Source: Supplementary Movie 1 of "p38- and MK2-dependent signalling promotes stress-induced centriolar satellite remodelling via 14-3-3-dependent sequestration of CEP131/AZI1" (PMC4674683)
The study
The authors work mainly in human U2OS osteosarcoma cells and ask how stress such as ultraviolet light affects centriolar satellites, small granules 70–100 nm across that cluster near the centrosome, and what part p38 and MK2 kinase signalling plays. CEP131 is a protein found both in satellites and at the centrosome.

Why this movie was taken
To check how the tagged protein behaves in living, unstressed cells of a stable line (U2OS Flp-In T-Rex) that inducibly expresses wild-type CEP131 fused to GFP. Supplementary Movie 2 shows a mutant form for comparison. One panel, one channel: GFP fluorescence in greyscale, white where GFP-CEP131 is. There is no marker for the nucleus, cell outline or microtubules, and no label says which bright spots are centrosome or satellites. 201 frames; the printed clock runs from 0 to 800 s, so about 4 s per frame (the caption says 10 min). Playback is 60x real time. No scale bar is seen in the first and last frames.

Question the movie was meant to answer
How do GFP-CEP131-positive structures behave over time in unstressed living cells?

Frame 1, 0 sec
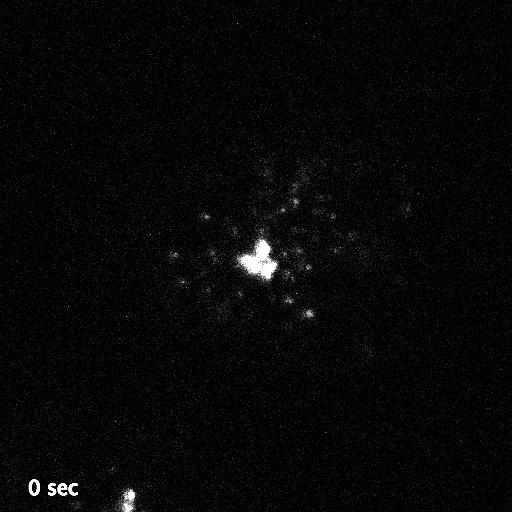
The cell keeps most of its GFP-CEP131 in one place, probably the centrosome with satellites packed tightly around it, and the rest in small granules scattered through the surrounding cytoplasm. In other work, satellites are non-membranous assemblies built on the scaffold protein PCM1. They carry centrosomal and ciliary proteins, and dynein pulls them along microtubules toward the centrosome, where the minus ends are anchored. The crowd around the centrosome is therefore thought to depend on continuing transport, and stress signalling could disturb it by acting on the motors, the scaffold or CEP131 itself. This movie gives the unstressed baseline: do the granules travel, join the cluster or leave it, and does the cluster hold together?

At the start, CEP131 is strongly concentrated in a three-lobed cluster, with roughly twenty much dimmer granules around it, becoming sparse farther out, as expected if they gather about a microtubule-organising centre. The lobes could be centrioles, clumps of satellites or both; the signal is saturated there and GFP alone cannot separate them. The granules differ in brightness, so they probably carry different amounts of CEP131, though some may simply lie out of focus. A second bright pair at the field edge probably belongs to a neighbouring cell. Motion cannot be judged yet.

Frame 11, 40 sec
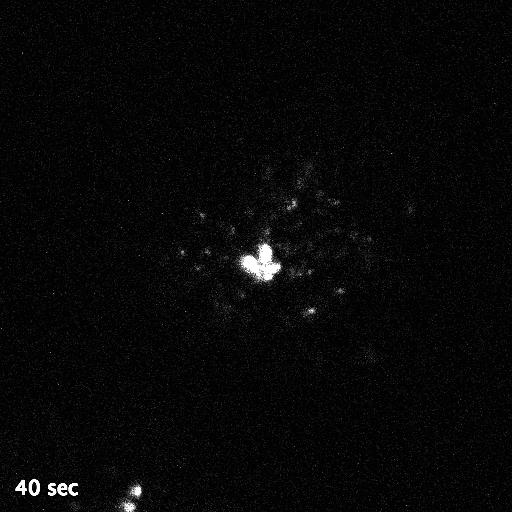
The cell is moving its CEP131 granules individually and in both directions, so their gathering around the centrosome is not a simple inward stream. The clearest traveller starts below the cluster, heads outward past a brighter granule that barely moves, and ends nearly twice as far from the cluster. It covers most of the distance in two short bursts, in the first 8 s and after 32 s, with slow drift between. This stop-and-go pattern suggests motor runs on microtubules, probably with kinesin for the outward legs, although neither is labelled. On the opposite side, two dim granules creep closer to the cluster, as dynein transport or local jostling could produce. Above it, two neighbours draw close together; they could be joining or just overlapping.

The central cluster stays together while the notch between two lobes deepens, so its parts probably shift relative to one another, though a tilt could also explain this. No granule is clearly seen entering or leaving it.

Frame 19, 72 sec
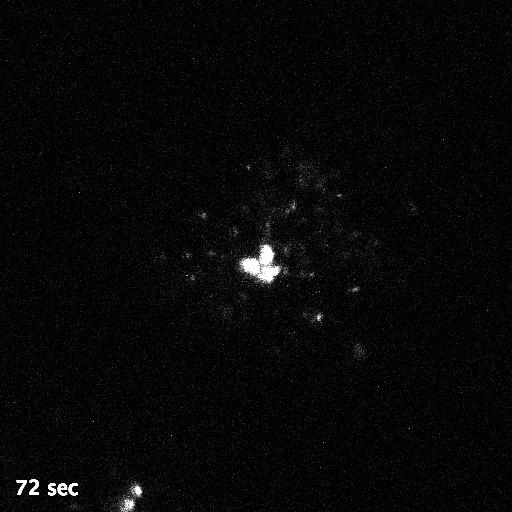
The cell gives neighbouring CEP131 granules different kinds of movement, so transport seems to be decided granule by granule rather than by a flow carrying them together. The earlier traveller makes another outward run in the first 12 s, then stays nearly still for about 20 s. This run-and-pause pattern strengthens the case for a motor engaging and releasing, or for tethering between runs. The brighter granule nearby is almost stationary until 56 s, steps outward by 64 s, then stops, so it too moves in a short burst rather than drifting. On the opposite side, two dim granules edge slightly inward while a third slips sideways and outward.

The cluster starts to give up a granule at its edge. A dim one that has sat at the tip of the upper lobe since the start is moving outward by 72 s, and its steps are small enough to follow from frame to frame. It probably let go of the lobe, though it was never seen inside it.

The cluster itself rearranges without dispersing: its left lobe becomes rounder, and narrow seams now mark off three bodies. They probably move relative to each other, although tilt or reduced saturation could also reveal the seams.

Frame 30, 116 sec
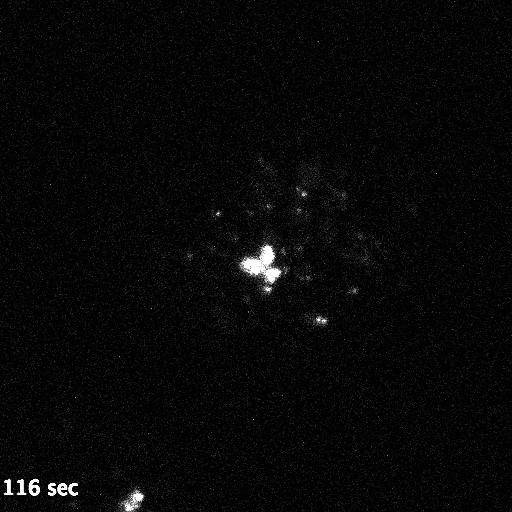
The cell now moves CEP131 bodies inward and outward at the same time, and its core probably sheds one. A compact granule that has come into view farther out than the brighter one streaks inward at 80 s and by 84 s lies against it as a doublet, losing more than a quarter of its distance from the core in about 8 s. That speed and the streak along its path fit a dynein run on a microtubule. The two stay paired without fusing, while the earlier outward traveller simply stays where it stopped. Left of the cluster, another granule hardly moves until 108 s, then jumps inward.

The granule that left the upper lobe's tip goes the other way. It moves out, pauses from 80 to 104 s and moves on, reaching well over one and a half times its starting distance by 116 s.

Between 92 and 96 s a brighter body appears just below the cluster as the lower lobe narrows. The core loses a comparable amount of signal in the same step, so it probably shed the body; a granule seen briefly nearby at 88 s is too faint to supply it alone. The body lingers, then touches the lobe again from 112 s, perhaps tethered.

Above the cluster, an elongated granule resolves into two that separate, so close contact need not mean permanent joining.

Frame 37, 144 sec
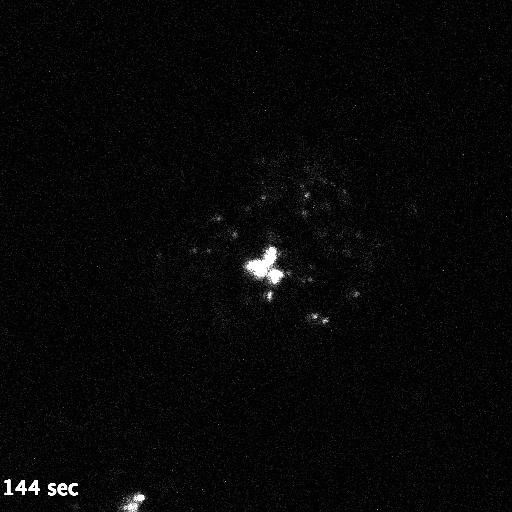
The cell separates CEP131 bodies that had been touching, so contact between satellites appears reversible. The two granules of the doublet, nearly merged at 120 s, are clearly apart by 128 s because the inner one moves back toward the cluster while the outer one hardly shifts. They then stay a short distance apart. Their meeting was thus a temporary encounter or a loose tether, not a lasting junction.

The body below the cluster also reverses. It touches the lower lobe until about 124 s, stretches outward from 128 s, and by 144 s is a separate, elongated body. Stretching along the exit direction would fit a motor pulling against a tether, or two unresolved granules. A second separation from the same lobe supports release from the cluster.

Meanwhile the upper and left lobes close their seam, so the core probably rearranges, although tilt remains possible. To the left, one dim granule hops inward between 140 and 144 s while its inner neighbour barely moves, and above the core the granule from the upper lobe's tip creeps farther out, again suggesting individual transport.

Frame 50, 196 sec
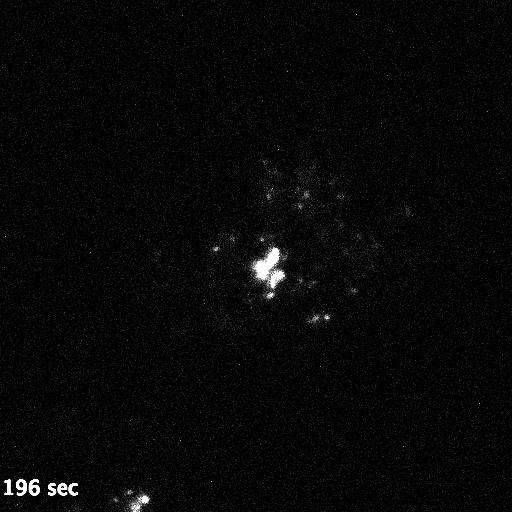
The cell now lets scattered CEP131 granules gather as well as separate, while its central cluster continues to rearrange without dispersing. To the left, the outer of two dim granules closes on its inner neighbour by 152 s. They remain barely resolved at 160 s, then form one brighter spot from 168 s that stays single and nearly still. The pair has probably joined or become stably tethered, since chance overlap would be expected to break sooner. The doublet on the opposite side nearly closes at 160 s and opens again by 168 s, which supports my loose-tether reading.

The body below the cluster gets no farther away: it changes from elongated to rounder while the lower lobe extends toward it. It was thus released only a short way, perhaps held by a tether or by balanced motors. Within the core, a small lower piece of the left lobe is set off by a seam at 168–180 s and blends back by 188 s, so that lobe probably contains several packed bodies. The left lobe also gradually draws inward, though tilt could contribute.

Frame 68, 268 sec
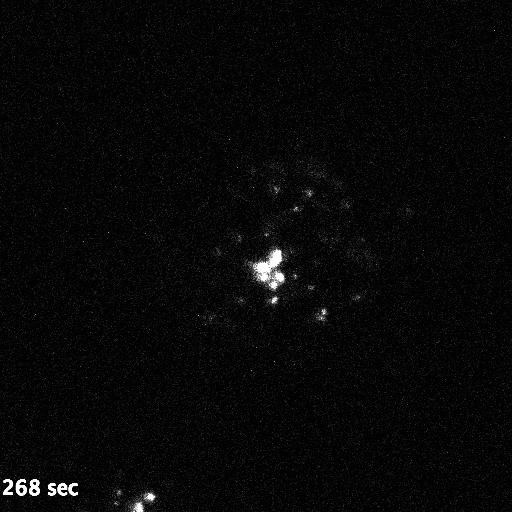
The cell again pulls apart CEP131 bodies that looked united. The spot to the left, which I had read as joined, is elongated by 208 s and clearly two by 220 s. Its inner member moves toward the cluster through 244 s while the outer stays almost in place, so the pair was only temporarily held together. Inward travel by one partner would fit dynein pulling it off a weak contact. I lose it before 256 s; a dim bulge on the left lobe at 268 s may be its arrival, but I cannot trace it there.

The opposite doublet closes again between 232 and 244 s, then stays compact and swings round, as two tethered bodies could.

The core also resolves into smaller units: from about 220–232 s the lower lobe becomes two rounded bodies, and the left lobe's lower piece is set off again. This supports packed bodies that can rearrange, though bleaching or tilt could sharpen the seams. The body below remains separate but close, consistent with a tether.

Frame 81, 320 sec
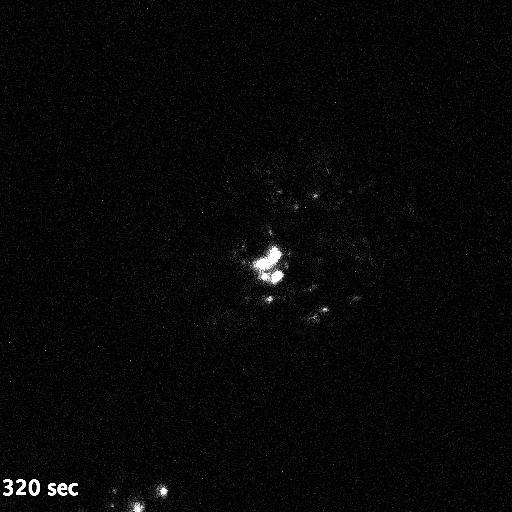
The cell regroups the units of its CEP131 core without losing the core itself. The left lobe's lower piece is set off by a clear gap and lies beside the lower lobe, whose two bodies close into one oval between 284 and 296 s. The upper and left lobes now form a continuous bar. Packed bodies are probably changing neighbours, although rotation in depth could also change which ones overlap.

The opposite doublet opens again after 304 s: its brighter member barely moves while the dimmer one slides sideways around the core and smears. Its path is neither inward nor outward, so cytoplasmic drift or a differently oriented microtubule could explain it. A dim granule to the right reaches the core's edge by 296 s, and from 304 s a similar spot sits a little farther round that edge. It has probably docked on the rim and slid along it without merging, though the two could be different granules.

In the neighbour, two bright bodies drift apart gradually, widening their gap by about 60%. They could be separating centrioles or satellite clumps. Many outlying granules have faded, but bleaching or focus could explain that without disassembly.

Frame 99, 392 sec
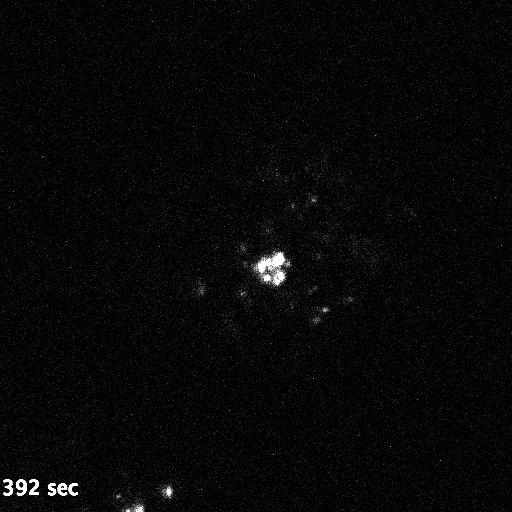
The cell sends the body it had held just below the core away in a fast run, so that tether was temporary. The body is bright and nearly still through 332 s, edges left at 336 s with a faint streak, and by 340 s lies well to the left at nearly the same brightness. At 344–348 s a dim, diffuse patch continues along its path, at about twice its former distance from the core. A motor, probably kinesin since the net movement is outward, could have pulled it free, and it then probably left focus; disassembly at that point is not excluded. A similar diffuse body comes into view farther out from about 368 s and may be the same one. A small granule at the lower left from 356 s is much fainter and probably separate; it edges toward the core by 392 s.

The core keeps its upper-left bar until about 368 s, then the left lobe bends downward by 380 s. By 392 s several bodies surround a dimmer centre, more compactly than before. This strengthens the packed-units reading, though tilt or bleaching could expose the gaps.

Elsewhere, the two granules above the core draw together by 332 s and part again by 380 s. The opposite doublet holds a nearly constant gap, and its smeared member looks compact again by 344 s, so that smear was not breakup.

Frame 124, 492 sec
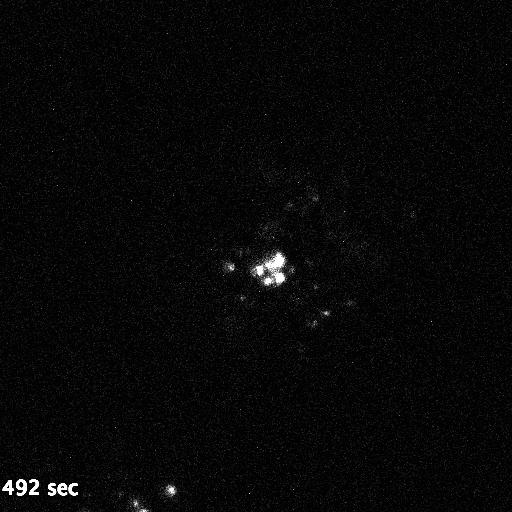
The cell brings a bright CEP131 granule inward from the left, then halts it short of the core, so an inward run need not end in arrival. A diffuse patch there drifts outward and fades from 392 to 424 s and is not seen at 440 s. A granule comes into view on that side at 452 s and covers more than half its distance to the core by 468 s, fastest at first and slowing as it nears. From then it barely advances through 492 s. It may be the same body passing through focus, or another. The run and stall would fit dynein pulling, then releasing or meeting resistance near the crowded core.

The core's left lobe parts from the upper bar, clearly by 476 s, leaving four main bodies close together but distinct. This favours loosely held units, though tilt or bleaching could sharpen the gaps.

Meanwhile the doublet and the dim granule below left scarcely move, so some granules are probably anchored while others travel. The neighbour's bodies stop separating, and the lower one now resolves into two, which weakens a simple separating-centriole reading.

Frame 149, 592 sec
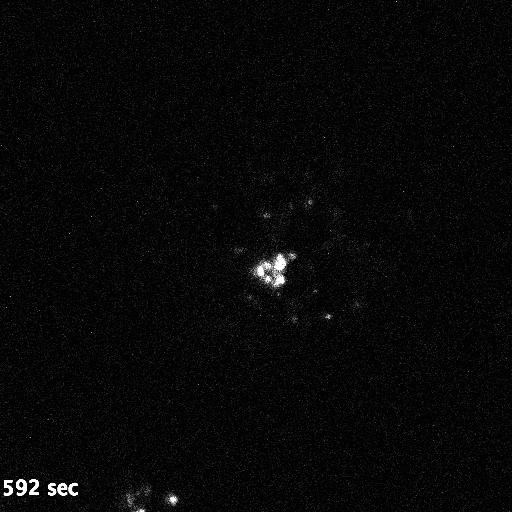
The cell holds the bright granule left of the core in place for about 50 s, then loses it in a single 4 s step after 544 s. A fast run would be quick enough, but leaving focus or dissolving could look the same, and the core gains no lasting signal to match an arrival. In other recordings of U2OS cells with GFP-CEP131, satellites also seemed to form and dissolve, with focus changes not excluded (PMC6070812).

The upper lobe bulges at 552 s, and at 556 s a small body stands at its outer edge, where it stays through 592 s. The lobe probably shed it. The vanished granule could instead have run past the core to this place in 12 s, but that link is a guess. A dim granule lower on the same edge is visible at the same time, so it is not the source.

Within the core, the upper bar divides, leaving about five bodies around a dimmer centre. This extends the packed-units reading, although bleaching or tilt could sharpen the gaps.

The doublet's dimmer member shifts sideways, mostly after 544 s, roughly doubling its gap from the nearly still brighter one, so any tether there has probably let go. Above the core, a granule creeps outward until 560 s, then stalls.

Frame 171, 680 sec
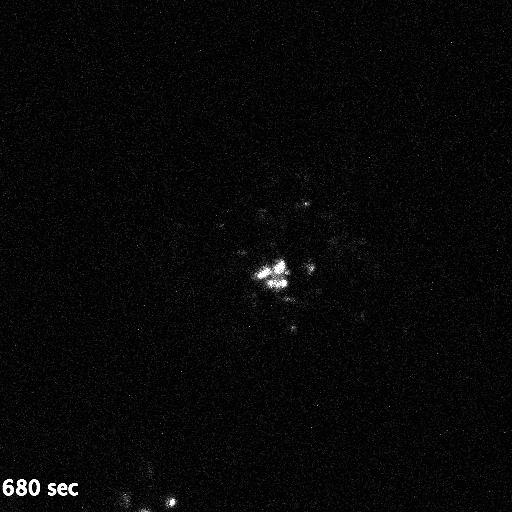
The cell now releases a CEP131 body from its core and keeps it nearby, the best-supported departure so far. The small body at the upper lobe's outer edge stays put through 620 s. By 624 s that edge is bare, a body of similar brightness lies clear of the core on the right, and the signal left in the core has dropped by about the same amount. It then moves only slightly farther out through 680 s. A brief motor run after a tether gives way would fit this, although the jump itself falls between two frames.

Below, the doublet's dimmer member creeps inward, roughly halving its distance to the core and stretching by 664 s, as slow pulling could produce. Its bright partner, still for minutes, runs off between 608 and 620 s and stops farther left. The run is mostly sideways around the core, so not all tracks here can be simple spokes from the centrosome. It stays near its new place afterwards.

The core regroups from about five bodies into three, with the left and lower pairs each closing into a bar. Because gaps close here, bleaching alone cannot explain the changing pattern; rearrangement or tilt remains.

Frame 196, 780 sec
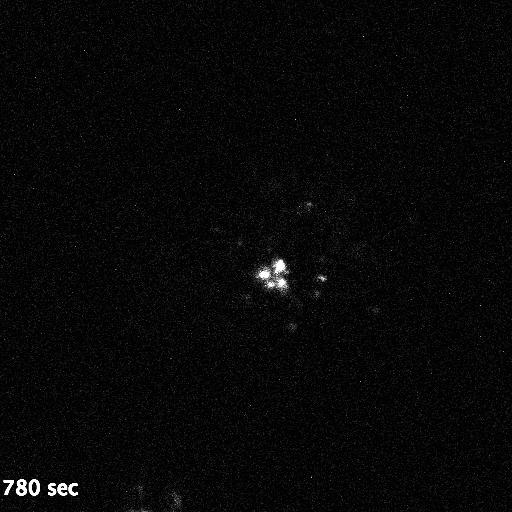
The cell keeps moving the CEP131 body that probably left its core. This body drifts outward and slightly around the core through 780 s, ending about a third farther away. Its slow, steady progress fits weak transport or cytoplasmic drift better than a fast motor run. A dim granule just below its path and a brighter one below the core hardly move from 696 s on, so these are probably held in place while the drifter is not.

Within the core, the left bar rounds up by 712 s and the lower bar splits by 728 s, leaving four bodies that then hold their arrangement. Bars thus form and reopen, as loosely packed units could, though tilt remains possible. The stretched granule below touches the lower right unit by about 728 s, lies just clear of it again from 736 to 768 s, then closes in and by 780 s can no longer be told apart from its edge. It has probably docked there, though it is dim and could be fading.

The neighbour's brightest body dims, partly recovers twice, and ends far dimmer and blurred. That suggests it leaves focus rather than disassembles.

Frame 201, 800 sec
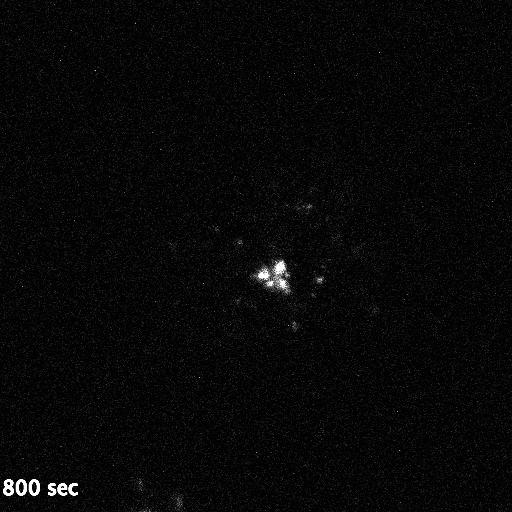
The cell keeps its CEP131 core intact to the end, and over these last 20 s little moves. The four core bodies hold their arrangement, while the lower right unit gains a faint extension pointing away from the core, clear from about 792 s. The stretched granule that closed in on this unit earlier is probably now attached there, but a packed body may be starting to work loose, or a slight tilt could draw the unit out. No separate body leaves.

The drifter on the right stops moving outward and stays within a small range, so its movement too is intermittent. The granules below it and below the core barely shift, as if held.

Across 800 s, this unstressed cell thus retains a compact core whose parts rearrange, surrounded by granules that pause, run in several directions and meet temporarily. Departures from the core's edge are well supported, since one granule was followed away and two others appeared as the core lost a similar signal; full entry into the core was never clear. That suggests a cluster maintained by loose contacts and continuing transport, although motors were not tested here.

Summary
The cell concentrates CEP131 in a compact core, probably the centrosome with satellites packed around it, and keeps the rest in small granules nearby. In other work, dynein helps carry satellites inward (PMC5219025). Here granules move individually and in bursts, in several directions. One runs outward in stages over the first 52 s, then stays put for minutes. Another runs inward at 76–84 s to meet a brighter granule. That pair touches and parts repeatedly, and another pair left of the core holds together from 168 s but splits by 220 s. The core gives up bodies at its edge. A dim granule leaves the upper lobe's tip from about 70 s. A brighter one appears below the core at 96 s, stays close, then runs away at 336–348 s. A third, at the edge from 556 s, jumps clear at 620–624 s and then drifts outward. The core itself stays together but changes from three lobes to a bar plus two bodies (320 s), about five bodies (592 s) and four (800 s). It is probably a loose assembly maintained by transport and weak contacts; neither motors nor microtubules were labelled.

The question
The movie answers the question partly. In this unstressed cell, GFP-CEP131 granules are mobile but intermittent: some run inward (76–84 s, 452–468 s), outward (0–52 s, 336–348 s) or sideways (608–620 s), while others barely move. In other recordings of U2OS cells with GFP-CEP131, satellites likewise explored locally and made rapid steps (PMC6070812). Granules meet and separate (84–128 s, 168–220 s), and the bright core persists to 800 s while its parts rearrange (compare 0, 320, 592 and 800 s). Departure from the core's edge is well supported: one granule is followed frame by frame (64–144 s), and two bodies appear as the core loses similar signal (92–96 s, 620–624 s). No granule was followed into the core beyond doubt. The movie cannot separate satellites from centrosome, identify motors, or exclude focus changes and tilt; bleaching probably explains much of the core's gradual dimming. One well-seen cell cannot show what is typical, or how stress or the mutant differs.

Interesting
First, the core seems to consist of bodies that change neighbours. Satellite clumps might be held by weak contacts around steadier centrioles. I am moderately confident, because bars both form and reopen, but tilt could mimic this. Fast three-dimensional imaging with centrin and PCM1 markers would test it.

Second, granules meet and separate without lasting fusion, sometimes after nearly a minute together. Satellites might exchange protein during such contacts. I am fairly confident of the reversible contacts, but exchange is a guess. Photoactivating CEP131 in one partner would show whether it passes to the other.

Third, bright granules wait for minutes and then run off within seconds. The body below the core dashes outward at 336–348 s, and the doublet's bright partner runs sideways at 608–620 s. A third, left of the core, disappears after 544 s without a visible path. They may be held by tethers or opposing motors until one side wins. I am fairly confident of the first two runs, but not of their cause, and the third could be a focus change. Faster volumetric tracking with labelled microtubules, with and without acute dynein or kinesin inhibition, would separate these possibilities.

